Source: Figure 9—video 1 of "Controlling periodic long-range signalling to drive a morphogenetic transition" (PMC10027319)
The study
The authors image starved Dictyostelium (AX3) cells on agar, which signal to each other with relayed waves of cAMP, and combine cell tracking, optogenetics, modelling and physical perturbation to ask how the signalling centre sets the wave pattern.

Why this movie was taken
It is a mechanical test. Low-melting-point agarose particles (radii 25-150 µm across experiments; this one is not stated) were placed in the cell field to constrain the path of the spiral tip, the inner end of a rotating wave. Cells express the cAMP sensor Flamindo2, which dims when internal cAMP rises, and the nuclear marker H2B-mCherry for tracking. Left: raw images; dark means high cAMP. Right: the same field, one dot per cell, red high and blue low cAMP. The line (yellow left, black right) is the recent tip track, which the caption says outlines the block; the cross at its end is probably the current tip. Wide-field, 10×; such recordings began about 5-6 h after starvation. The printed clock, apparently h:min:s, runs 00:03:05 to 02:00:05. Scale bar 100 µm.

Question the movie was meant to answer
How do the rotating cAMP wave and the cells around it behave over time when a physical block occupies the signalling centre?

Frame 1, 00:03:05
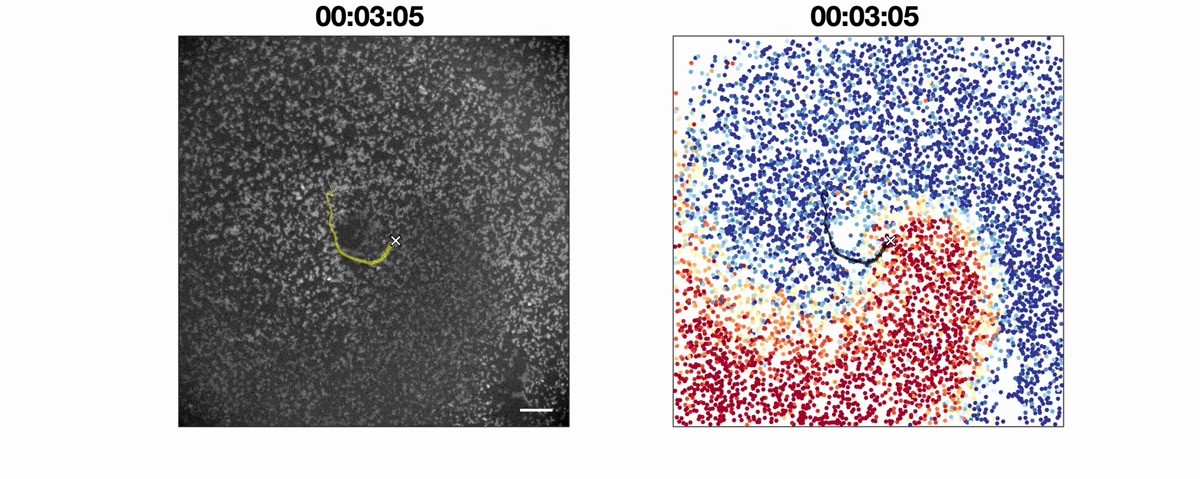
Starved *Dictyostelium* cells coordinate by relaying cAMP. A cell whose receptors bind extracellular cAMP makes and secretes more, exciting its neighbours, then adapts and stays briefly refractory while phosphodiesterase clears the signal. Cells also crawl toward each oncoming wave, so repeated waves gather them. A broken wave can curl into a spiral that re-excites cells every turn, making its tip a self-sustaining pacemaker. In unobstructed aggregates, the path of the tip is known to tighten and rotation to speed up as cells gather. The agarose block tests whether fixing the size of that path limits these changes.

Here the spiral is already running and appears anchored to the block. Flamindo2 reports a broad band of high-cAMP cells that ends beside a nearly cell-free gap about 110 µm wide, probably the block. The recent tip track passes around roughly half of the gap, close to it on some stretches and a few cell widths away on others, and, if the cross marks the current tip, runs counterclockwise. The outer edge of the band is then the advancing front, where resting cells are being recruited abruptly; the more mixed, intermediate cAMP levels behind it fit cells recovering one by one. Cells remain scattered as a fairly even field without streams, so signalling is organised before aggregation is obvious.

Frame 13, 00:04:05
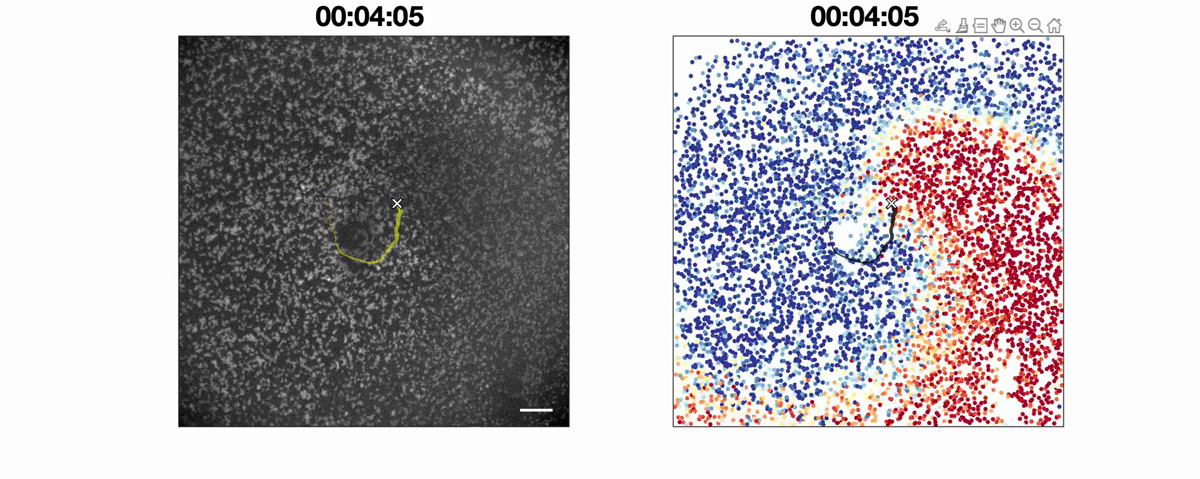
The cAMP wave is turning around the block, confirming counterclockwise rotation: the tip climbs one flank by roughly 110 µm in a minute, about a sixth of a turn. If that pace holds, each cell would be re-excited about every 6 min. Farther out, the front sweeps roughly 300 µm in the same minute, far faster than these amoebae can crawl. The signal is therefore passed from cell to cell through a nearly stationary field: a sparse patch near the field's edge stays put while cells on both sides of it fire.

Behind the front, cells beside the tip's path fall from high to low cAMP within about a minute, as Flamindo2 recovers. Adaptation of cAMP synthesis and breakdown by phosphodiesterase probably drive this, leaving refractory cells that keep the wave running one way.

On this flank, responding cells lie between the gap and the tip track, so the tip is not following the gap's edge all the way round.

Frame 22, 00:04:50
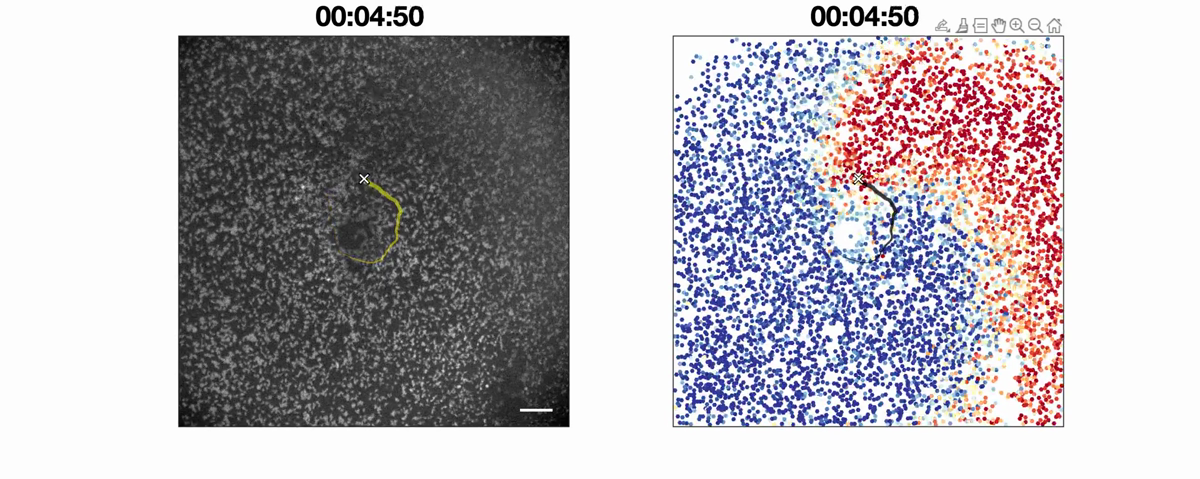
The spiral tip keeps pivoting counterclockwise, now across the far side of the gap. It covers roughly 120 µm in 45 s, faster than before, and its angle around the gap still fits a turn of very roughly 4–6 min. Away from the tip, the front advances about 300 µm/min, nearly twice the tip's speed. That is expected in excitable media: near the tip the front is sharply curved, so each firing cell must share its secreted cAMP among more resting neighbours.

Behind the front, Flamindo2 recovers through the cells the tip has just passed, and the older, outer part of the wave fades near the opposite field edge. Low-cAMP cells now lie on both sides of the arm, those ahead probably excitable again and those behind probably refractory.

The tip path is off-centre: close to the gap earlier, now about 100 µm from its edge. Cells in between reach mostly intermediate cAMP, as in a weakly excited spiral core, so the visible gap alone does not set the path.

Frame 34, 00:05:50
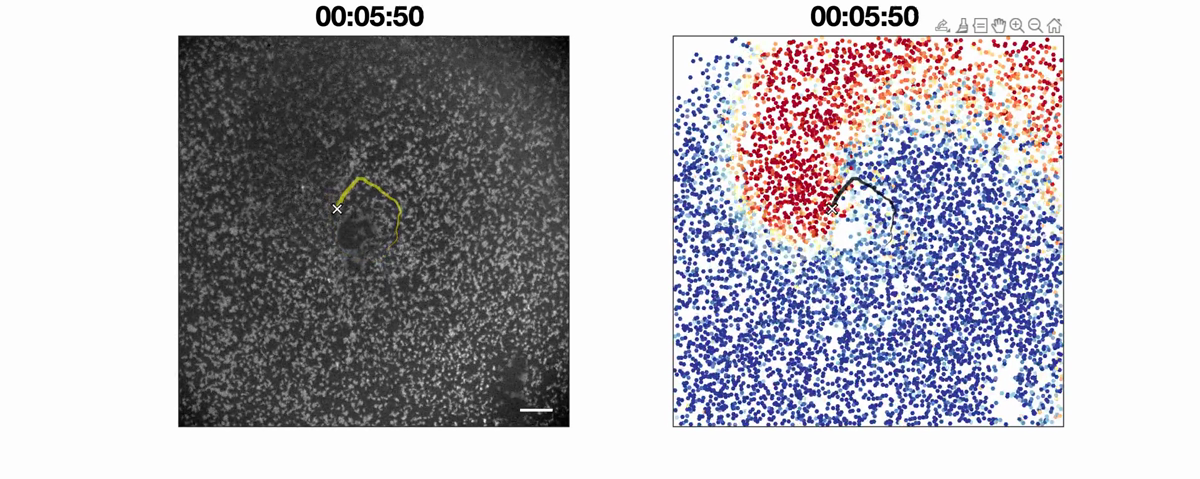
The resting cells ahead of the spiral now fire, supporting the earlier guess that they had regained excitability. The tip turns the corner of its loop and heads back toward the gap. It covers only about 20 µm in the first 15 s, then roughly 35–40 µm per 15 s, possibly because a sharply curved front struggles to recruit cells at the turn. Meanwhile the outer front keeps sweeping at about 300 µm/min.

On this flank, responding cells reach high cAMP almost to the gap's edge, and the tip lies roughly 50 µm from it, half its earlier distance. The loop therefore seems tethered to the block on one side and free to bulge into the cell field on the other.

Cells the tip passed a minute ago have returned to low cAMP, and recovery spreads outward behind the arm. These cells must become excitable again before the next turn, probably within about 5 min.

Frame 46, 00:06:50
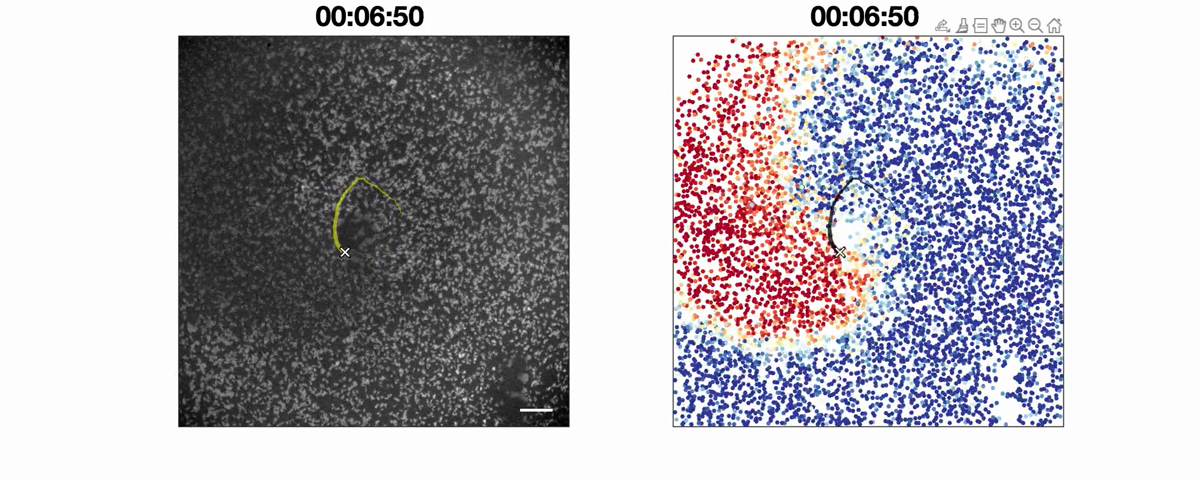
The spiral tip is now sliding along the edge of the block. Over this minute it travels about 140 µm, at a fairly steady 30-40 µm per 15 s, and begins to curl around the near end of the gap. High-cAMP cells reach almost to the gap's edge, so the 50 µm margin noted at the last frame has largely closed. With no cells to recruit inside, the relay probably has to follow this boundary, whereas on the opposite flank it could bulge outward. Cells still inside the bulging part of the loop are mostly back to low cAMP.

The tip covers roughly a quarter turn in this minute. Since the first frame it has completed about three quarters of a turn in 3.75 min, so one full turn should take about 5 min. The outer front still advances about 300 µm/min and has recruited cells out to the nearest field edge.

Behind the arm, Flamindo2 recovers across most of the region that was high a minute ago. The cells themselves remain an even, stream-free field.

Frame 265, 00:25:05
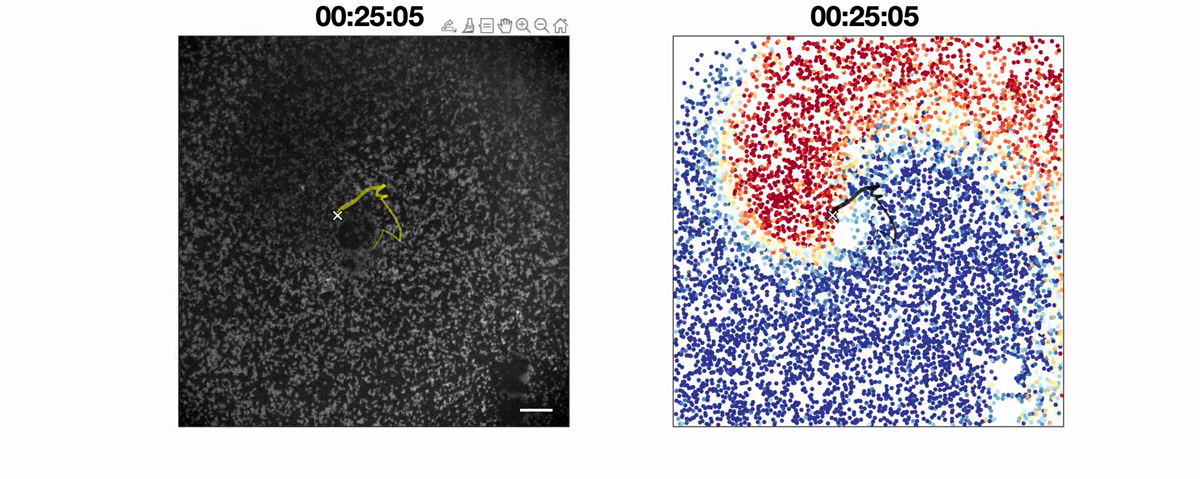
The spiral is still pinned to the block after about four more turns, but its rhythm has begun to quicken. Cells across the field are now re-excited about every 4.65 min, against 5.0 min at the start, and the interval has shortened a little with each turn. The outer front still travels slightly above 300 µm/min, so the pacemaker has sped up while the relay through the field has not changed. Maturing excitability or a smaller loop could each explain this.

The tip now follows the gap closely around nearly half its edge. On the opposite flank it still leaves the boundary, lingers there for about a minute and zigzags outward before rejoining it. Cells there reach only intermediate cAMP, so the sharply curved front probably fails to recruit them fully; with the tip poorly defined, some zigzags may be tracking error. The outward bulge grows and shrinks by about 50 µm between successive turns, so any tightening is uneven.

Cells have become slightly denser around the block, as expected if chemotaxis has begun to gather them, but the field remains without streams.

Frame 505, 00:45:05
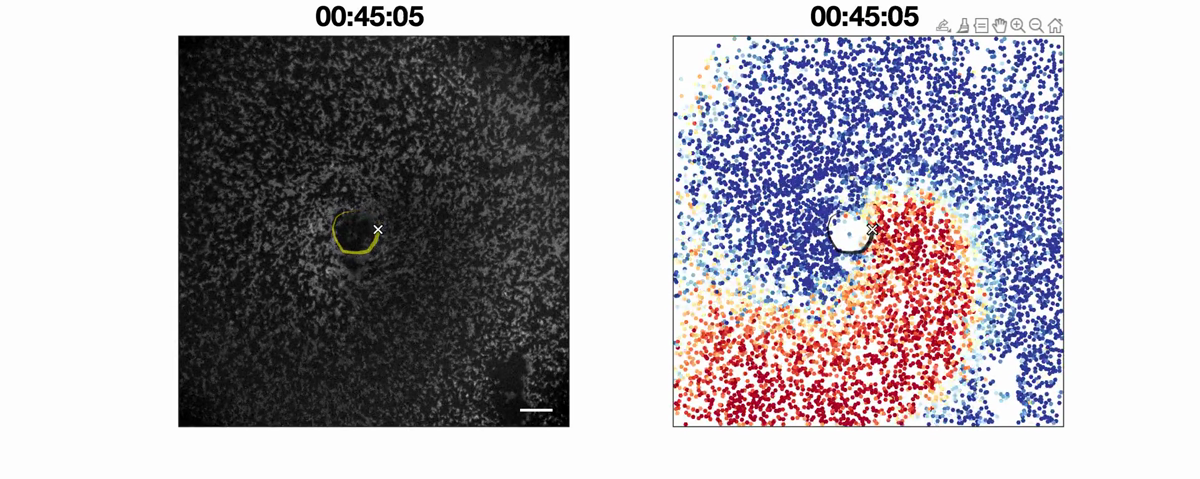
The spiral has lost its outward bulge, and its tip now follows the block's edge all the way round. Cells on the flank that earlier responded only partly now reach high cAMP almost to the gap, so the curved front can recruit them. Cells look denser around the gap, and many are elongated, as expected after repeated chemotaxis. Crowding probably gives the tip a stronger relay beside the block, though rising excitability as the cells develop could also contribute.

The path is now nearly circular, about 140 µm across, after shrinking from roughly 185 µm over several turns. A turn takes about 4.3 min, down from 4.65, so the rhythm has kept quickening even though the tip itself has slowed to about 100 µm/min. Tight curvature, incomplete recovery of the cells ahead, or both could hold the tip back. The outer front has begun to slow, to just under 300 µm/min, so with the shorter period successive waves lie closer together and the spiral arm winds more tightly. The block now sets the size of the loop, but the rhythm has not been held fixed. Local clumping is starting, but without long streams.

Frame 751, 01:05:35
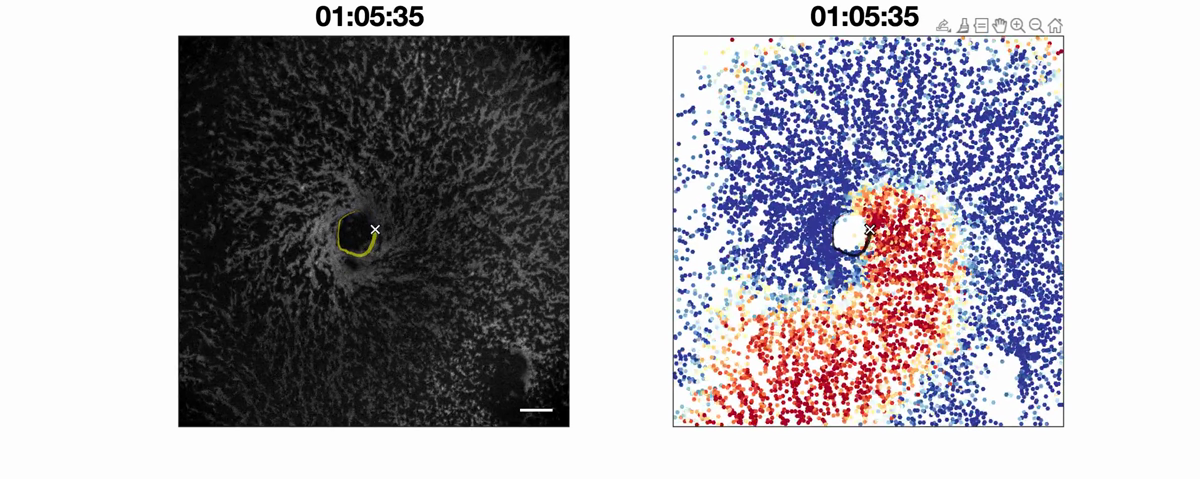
Repeated waves have now reorganised the cells: chemotaxis has drawn the even field into short, branching streams that point toward the block from all sides. Cells are crowded around its edge, most densely on one flank, and thinning at one outer margin. Streams probably build because each cell relays cAMP as it crawls, attracting those behind it, and cell adhesion may help hold them together.

The spiral stays pinned even as its surroundings condense. A turn now takes about 4.0 min, down from 4.3, although the loop has hardly changed at about 130 µm across and the tip still moves at roughly 100 µm/min. Path size alone therefore does not explain the quickening, and more excitable or faster-recovering cells are a likely cause.

The outer front has slowed to about 240 µm/min. Cells re-excited sooner may be less fully recovered, and the gaps opening between streams may also weaken relay.

In the corner of the field beyond the thinning margin, waves that had travelled outward from the block now enter from the field's edge and run inward. Cells there also fire slightly more often, about every 3.85 min, so a second, unseen pacemaker has probably captured them.

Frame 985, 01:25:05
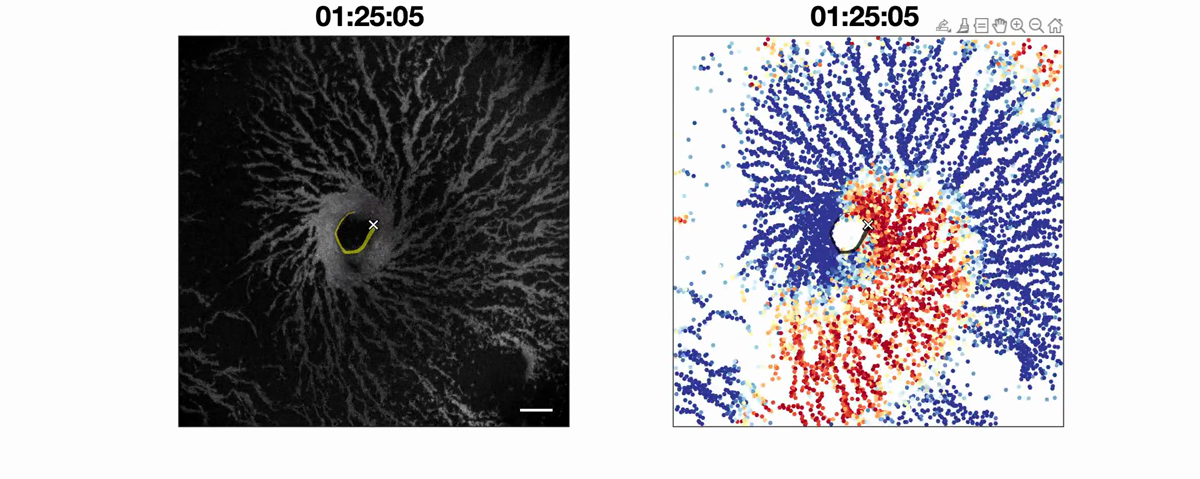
The cells have moved from short clumps into long, branching streams that feed a dense ring around the block, while the outer margin that was thinning has emptied. Streaming probably reinforces itself, since crowded cells relay cAMP more strongly and draw in those behind them.

The pacemaker changes less than the tissue. The spiral still turns counterclockwise along the block's edge, on a path about 110–120 µm across. A full turn takes about 3.8 min, against 4.0 min before, so the quickening continues but has slowed. The tip moves at about 90 µm/min and the outer front at about 220 µm/min. The block has kept the loop from collapsing; it has not stopped the rotation from speeding up. Cells on the streams still rise and recover together as one arm, so the bare ground between streams does not break relay.

Beyond the emptied margin, the captured corner now forms a separate group of streams. It fires as a wave moves inward from the field's edge, out of step with the nearest cells of this aggregate, and about every 3.5 min. Its faster rhythm confirms that it answers to another pacemaker.

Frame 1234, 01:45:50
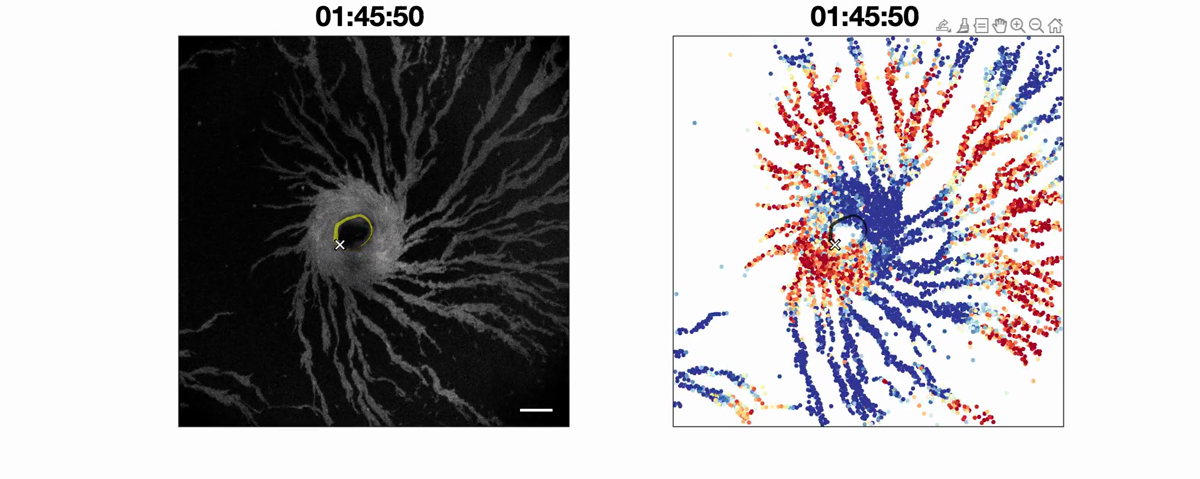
The tissue keeps condensing while the pacemaker's rhythm quickens only slightly. Neighbouring streams have merged into fewer, thicker cables separated by broad bare ground, probably through continued chemotaxis and cell-cell adhesion. They curve into a dense ring that has widened from roughly 250 to 320 µm.

The spiral remains pinned and counterclockwise. One turn takes about 3.7 min, against 3.8 before, and the tip's path has shrunk slightly to about 105 µm. Some cells now lie inside that path, so they probably press onto or over the block, which would make it a slightly soft floor on path size. The tip moves at roughly 85–90 µm/min and the outer front at about 210 µm/min. The levelling of the rhythm need not be due to the block: in this study's unobstructed spirals the period also flattens, at 3.5–3.9 min by this time.

The separate group beyond the emptied margin still fires from the field edge inward, now about every 3.5 min, so it keeps gaining on the main spiral.

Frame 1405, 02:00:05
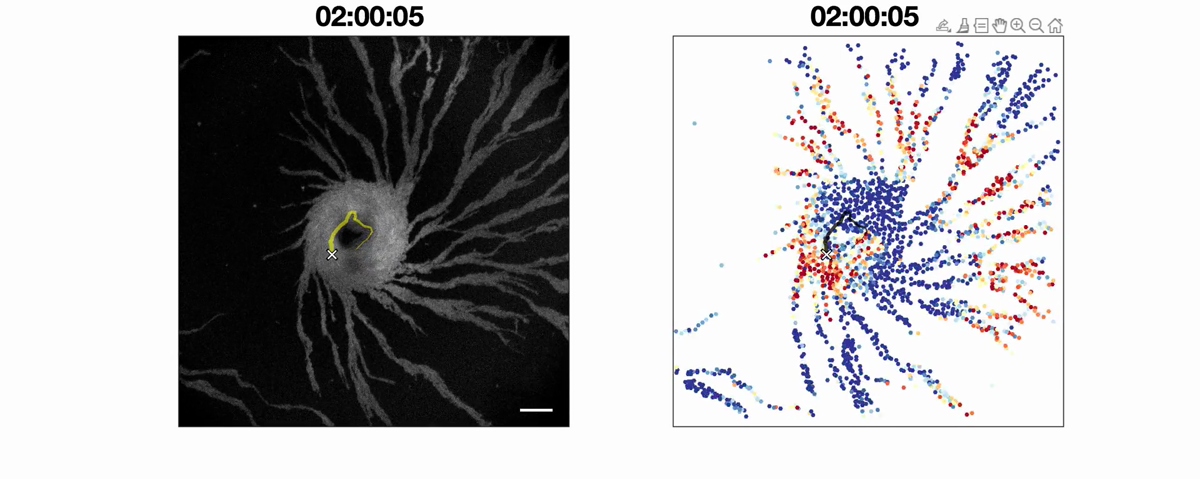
The spiral keeps its rhythm as aggregation nears completion: one turn takes about 3.65 min, barely less than before, while chemotaxis has widened the dense ring slightly, from roughly 320 to 345 µm. Remaining streams are fewer and more separated, and almost none persist on the ring's emptied side. The recent loss of dots is probably a tracking limit, because the ring itself remains dense. A second high-cAMP band crosses the streams outside the ring, so successive waves now lie much closer together than at the start.

The spiral tip now follows a less regular path. It cuts straight along one flank, crawls at about 70 µm/min on the next, swings outward by about 30 µm, then covers nearly 100 µm in 30 s. The cell-free gap has shrunk and cells with mixed cAMP levels appear inside the loop, so they probably sit on the block and give the tip patchy relay. Tracking error could contribute.

The separate group continues to fire about every 3.5 min, slightly faster than the main spiral, and has shifted by most of a cycle relative to it since the two parted. That drift is what two independent pacemakers would produce.

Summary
Starved *Dictyostelium* cells relay cAMP: each cell detects it, makes and releases more, then recovers. Here the relay is a counterclockwise spiral pinned to a cell-free gap about 110 µm wide, probably the agarose block, from the first frame. At first it turned every 5.0 min through an even cell field, its tip close to one flank and bulging outward on the other, where cells responded weakly. By 45 min those cells reached high cAMP and the tip followed the whole edge, on a path about 140 µm across.

Chemotaxis toward the repeated waves built short streams by 65 min, long streams feeding a dense ring by 85 min, and a ring about 345 µm across at 120 min. Meanwhile the period shortened almost every turn: about 4.65 min at 25 min, 4.3 at 45, 4.0 at 65, 3.8 at 85 and 3.65 near the end. Outer waves slowed from roughly 320 to 190 µm/min, so the spiral arm wound more tightly. Finally, cells entered the tip's loop and its path became irregular. From about 45–65 min, cells in one corner were captured by another pacemaker with a slightly shorter period.

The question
The block held the spiral for two hours and limited how far its loop could shrink, but it did not hold the rhythm. The period fell about 27%, and the distance between successive waves fell from about 1,600 to 700 µm. Three unobstructed spirals from the same study start at 5.2–5.8 min and level off at 3.5–3.8 min, with similar slowing of the outer waves. Their loops end roughly 40–55 µm across, against about 100 µm here. A loop twice as wide thus runs at about the same period, so contraction of the tip's path to that small size is not needed for rotation to speed up or the arm to tighten. Between about 49 and 69 min the period also fell while the pinned loop stayed near 130 µm. A change in the cells, such as rising excitability, is the likelier driver. The study's model with a barrier likewise keeps progressing, but the movie does not measure excitability. The loop did shrink from about 185 to 100 µm, so a smaller contribution from path size remains possible, and this is one block of one size.

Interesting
1. Outer waves slowed by about 40% while the period shortened. Crowding alone should do the opposite: in a model of cAMP relay, waves travel faster where cells are denser [PMC6408547]. Less recovered cells or bare ground between streams could explain it. The slowing is sure, the cause not. Optogenetic pacing at fixed periods in even and streamed fields would separate them.

2. The early bulge vanished as cells crowded the block. Density may strengthen relay enough for a sharply curved front to follow the edge; maturing excitability could do the same. I am moderately confident of the change, though tip tracking adds error. Vary seeding density around identical blocks at one developmental age.

3. Late in the movie, cells with mixed cAMP levels lie inside the loop and the tip wanders. Cells climbing onto the block may be freeing the spiral from it. This is tentative, since nuclear tracking also falters. Confocal imaging of labelled blocks, tall versus flat, would test it.

